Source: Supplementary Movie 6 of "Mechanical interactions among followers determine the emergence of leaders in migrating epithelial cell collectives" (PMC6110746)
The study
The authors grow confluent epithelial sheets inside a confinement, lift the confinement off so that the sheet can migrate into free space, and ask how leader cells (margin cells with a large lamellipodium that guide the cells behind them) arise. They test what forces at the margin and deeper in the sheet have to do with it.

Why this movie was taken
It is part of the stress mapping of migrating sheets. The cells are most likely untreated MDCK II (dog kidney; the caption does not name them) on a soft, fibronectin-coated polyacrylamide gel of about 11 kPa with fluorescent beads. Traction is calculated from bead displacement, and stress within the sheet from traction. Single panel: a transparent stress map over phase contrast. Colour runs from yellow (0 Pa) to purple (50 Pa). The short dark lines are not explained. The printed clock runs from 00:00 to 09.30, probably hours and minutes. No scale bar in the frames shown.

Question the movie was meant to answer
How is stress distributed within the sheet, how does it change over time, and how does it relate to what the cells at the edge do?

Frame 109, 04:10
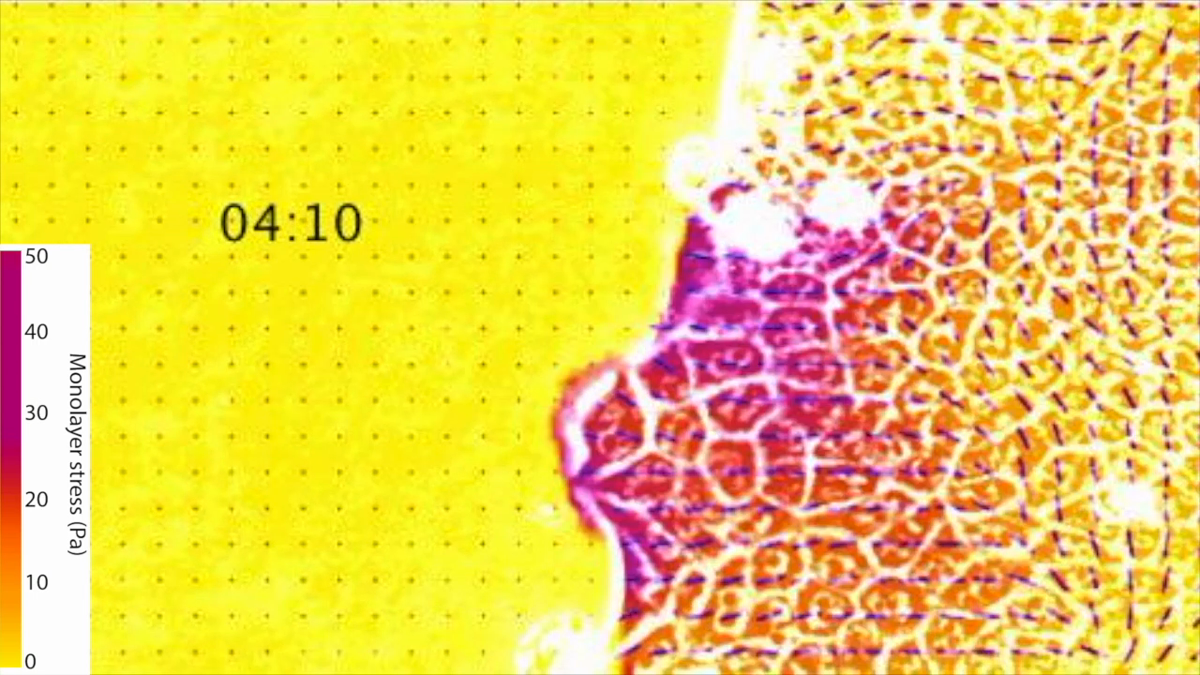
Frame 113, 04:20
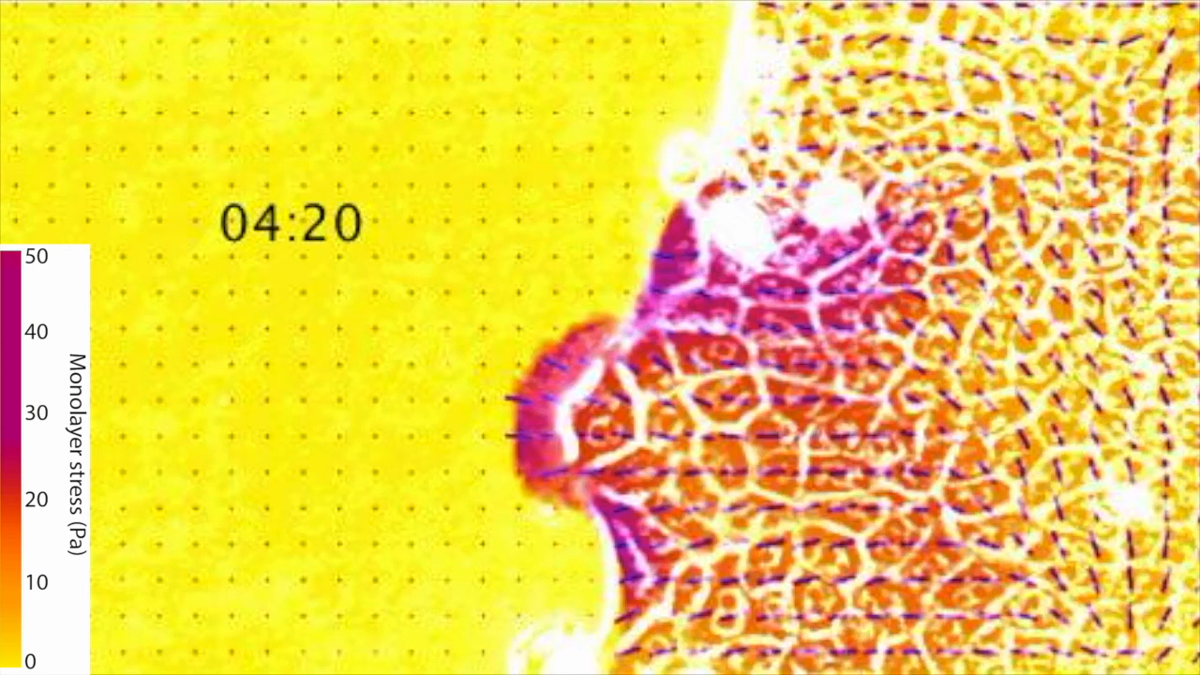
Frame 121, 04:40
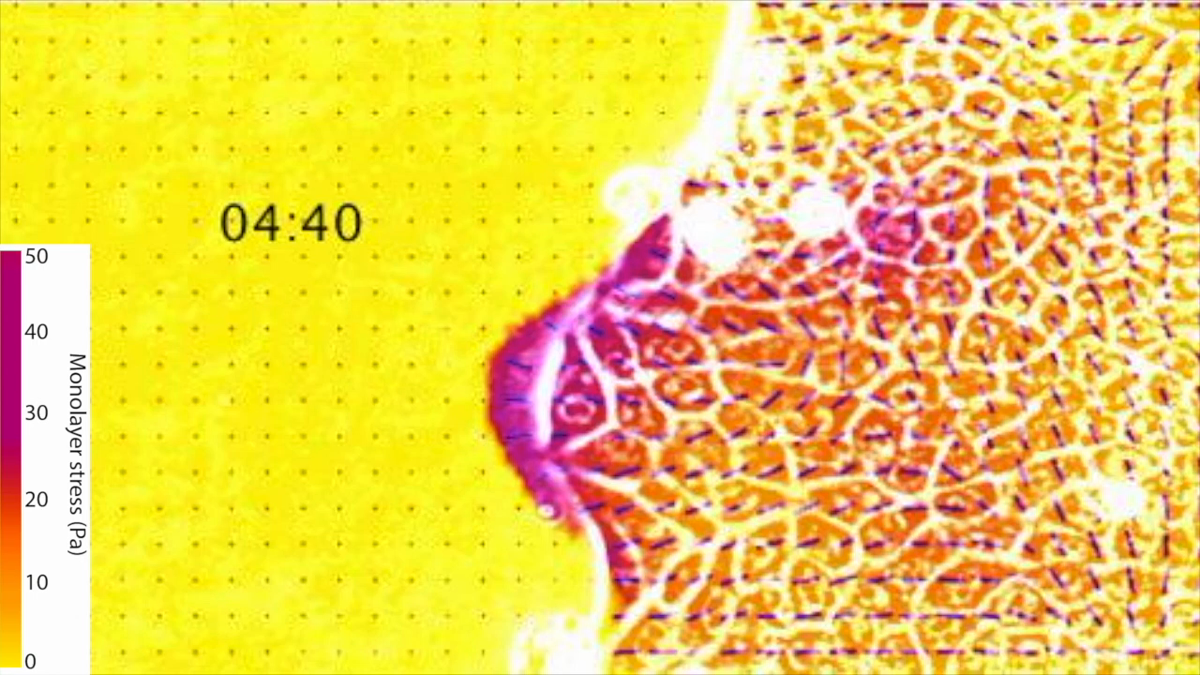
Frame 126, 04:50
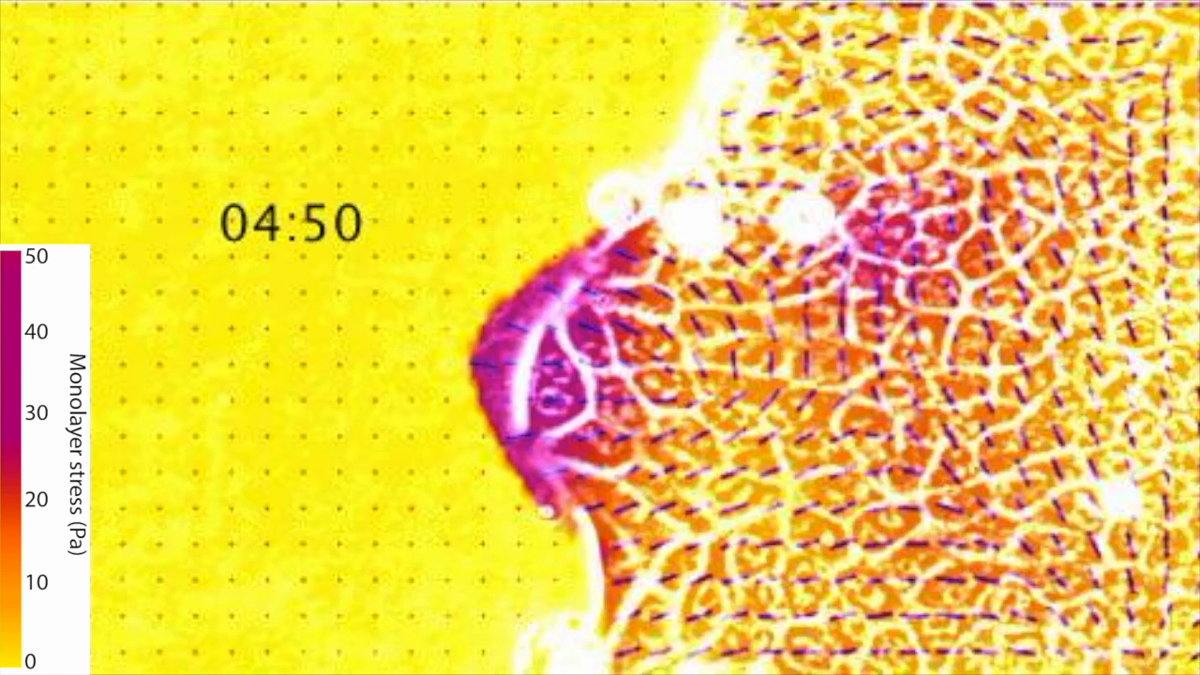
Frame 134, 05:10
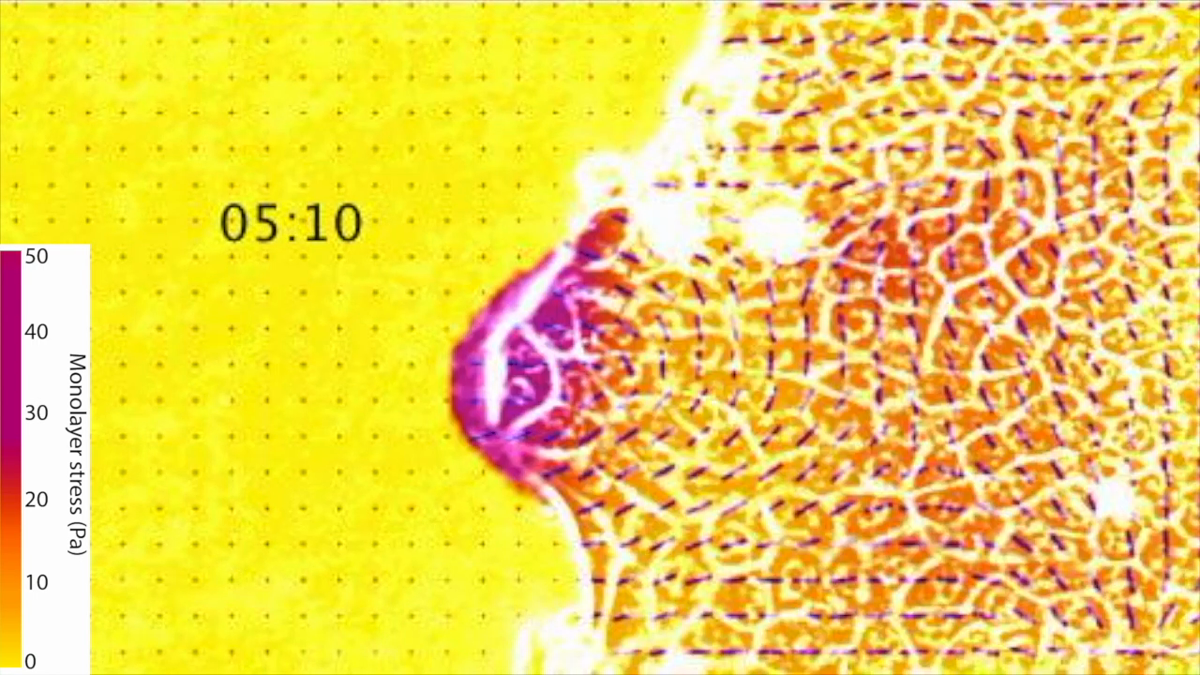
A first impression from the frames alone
The follower stress maximum moves rearward through the tissue while the cells move forward, rather than only collapsing in place. Seen: until about 04:10 the patch sits within the first rows beside the rounded cells. At 04:40–04:50 its peak lies several rows deeper, beyond those cells. By 05:40 a weaker, broader maximum lies deeper still. Over the same interval the rounded cells are carried outward, so the maximum and the tissue move in opposite directions. Established: stress and strain-rate waves travelling inward from a free edge are known in expanding epithelial sheets. Inference: leader emergence may launch an unloading front that pushes the tension peak rearward. The notes describe a hand-off to the leader. Part of the load may instead have gone backward.

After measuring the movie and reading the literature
Deep tension peak outlasts collapse behind emerging leader
In one event in one dog-kidney cell sheet, the tense patch behind an emerging leader cell collapsed from the front, leaving its deeper part as the new peak, while tension rose modestly in still deeper cells on one side as a wave of forward movement spread backward; whether the wave moved the tension is unproven.

This rests on one leader, one event and one stress movie. The test most needed for the proposed mechanism came out against it: across the whole movie, the stretch proxy did not correlate with stress change in the deep cells (rho -0.04 to 0.20).

A tense patch sits behind the margin for four hours before one margin cell spreads into a leader. The first reader said that its maximum then moves backward while the cells move forward. In the decoded maps the patch splits between 04:10 and 04:50. The front part merges with the leader; the rear part becomes a separate maximum at x 843, then 877 and 912 by 05:40, weakening from 27 to 15 Pa. The tissue moves the other way.

But the place where the deep peak stands at 04:50 had held 23-26 Pa for two hours already. There, the old shoulder outlived the collapsing front. Colours saturate above about 28 Pa, so the earlier peak cannot be placed.

Was load also gained deeper? In part. The upper deep box rose from 7.9 to 12.7 Pa, above its earlier maximum of 10.1. The boxes on the leader's axis and below rose too, but not above theirs. The flank clearly passed its earlier limit in 4 of 10 bands, all above the leader's axis. Rises of similar size came at 120-150 min, before the event. Along approximate cell tracks in the upper region, tension up to doubled while it vanished nearer the leader.

A backward wave of motion is the firmer finding. Cells began to move row after row, from 238 min near the margin to 287 min at the deepest measured, and the authors' velocity movie of apparently the same event shows the same order. The upper stress rise began as the wave arrived, without more traction in that box. This fits tension being passed inward, but cause is untested, and so is any role of the leader in starting the wave.

Rivals remain: ordinary wandering of stress, image-border error in the reconstruction, and a strong traction patch by the rounded cells, which peaked at 04:40 nearest the bands with the largest gain.

The paper reports tension before emergence and prints a separate deep maximum in Fig. 1c without remark. Its HaCaT stills also end with a maximum well behind the leader. Backward waves of motion and stretching are known. What is left as new is the splitting of one patch around one leader, seen once. Unclipped maps for many leaders would be needed.

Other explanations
(a) Front collapse leaves a pre-existing shoulder, and the deeper rise is the ordinary wandering of a rugged stress landscape (0.3). For: the site was already at 23-26 Pa; comparable rises at 120-150 min; earlier maxima not exceeded in 2 of 3 boxes; no stretch correlation. Against: the upper box does exceed its earlier maximum (12.7 against 10.1 Pa), in step with the collapse, and cell tracks there up to double.
(b) Reconstruction artefact near image borders (0.15). For: the dark lines align with the borders, stress falls to about 3 Pa at the right border, and errors are largest near optical edges (PMC3585344). Against: the peak is about 290-320 px from the right border; the velocity wave is independent of reconstruction.
(c) Local contractile patch beside the rounded cells (0.15). For: traction above the peak (x 820-960, y 90-200) rises from about 0.65 to 0.98 at 04:40 and collapses to 0.2 by 05:10, as the peak fades; the stress gain is largest in the bands nearest it. Against: it does not easily explain the rise in the low-right box (4.1 to 9.1 Pa). It may contribute even if not the sole cause.
(d) Display gain change: unlikely; front and back change in opposite directions in the same frames.

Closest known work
Nearest opened: PMC4109844 (Zaritsky 2014): under HGF, coinciding backward waves of acceleration and stretching, the maximum moving opposite to the tissue. Same kinematics; stress not measured in passages read.
PMC5990758 (Tlili 2018, opened): MDCK velocity waves travel backward; the model has advancing cells pull followers. No single leader, no measured stress map in passages read. It describes Serra-Picamal 2012 (not opened, not found in search), mechanical waves travelling backward after confinement release: probably the parent result.
PMC5379206 (opened): tension builds up in expanding MDCK islands; no leader-linked shift in passages read. PMC3585344 (opened): limits of stress reconstruction. PMC6110746 (source, opened): tension before emergence. PMC7892579, PMC8548211, PMC12377714 (openings only): ERK/EGFR waves, untested here.
Left as new: only the split of one patch into a leader part and a deeper part around a single leader, seen once.

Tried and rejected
Rejected: a display gain change; a peak appearing from nothing in the lab frame; a maximum that keeps marching inward; deep gain along the leader's own axis (5 of 10 bands do not pass their earlier maximum); stretch predicting stress change over the movie; local traction rise inside the deep upper box. Movie 5 cannot serve as a control (traction only). The bottom-left blob was a poor drift marker, moving or hitting the search limit in many steps, so drift is bounded only loosely. Traction arrow directions were not used.

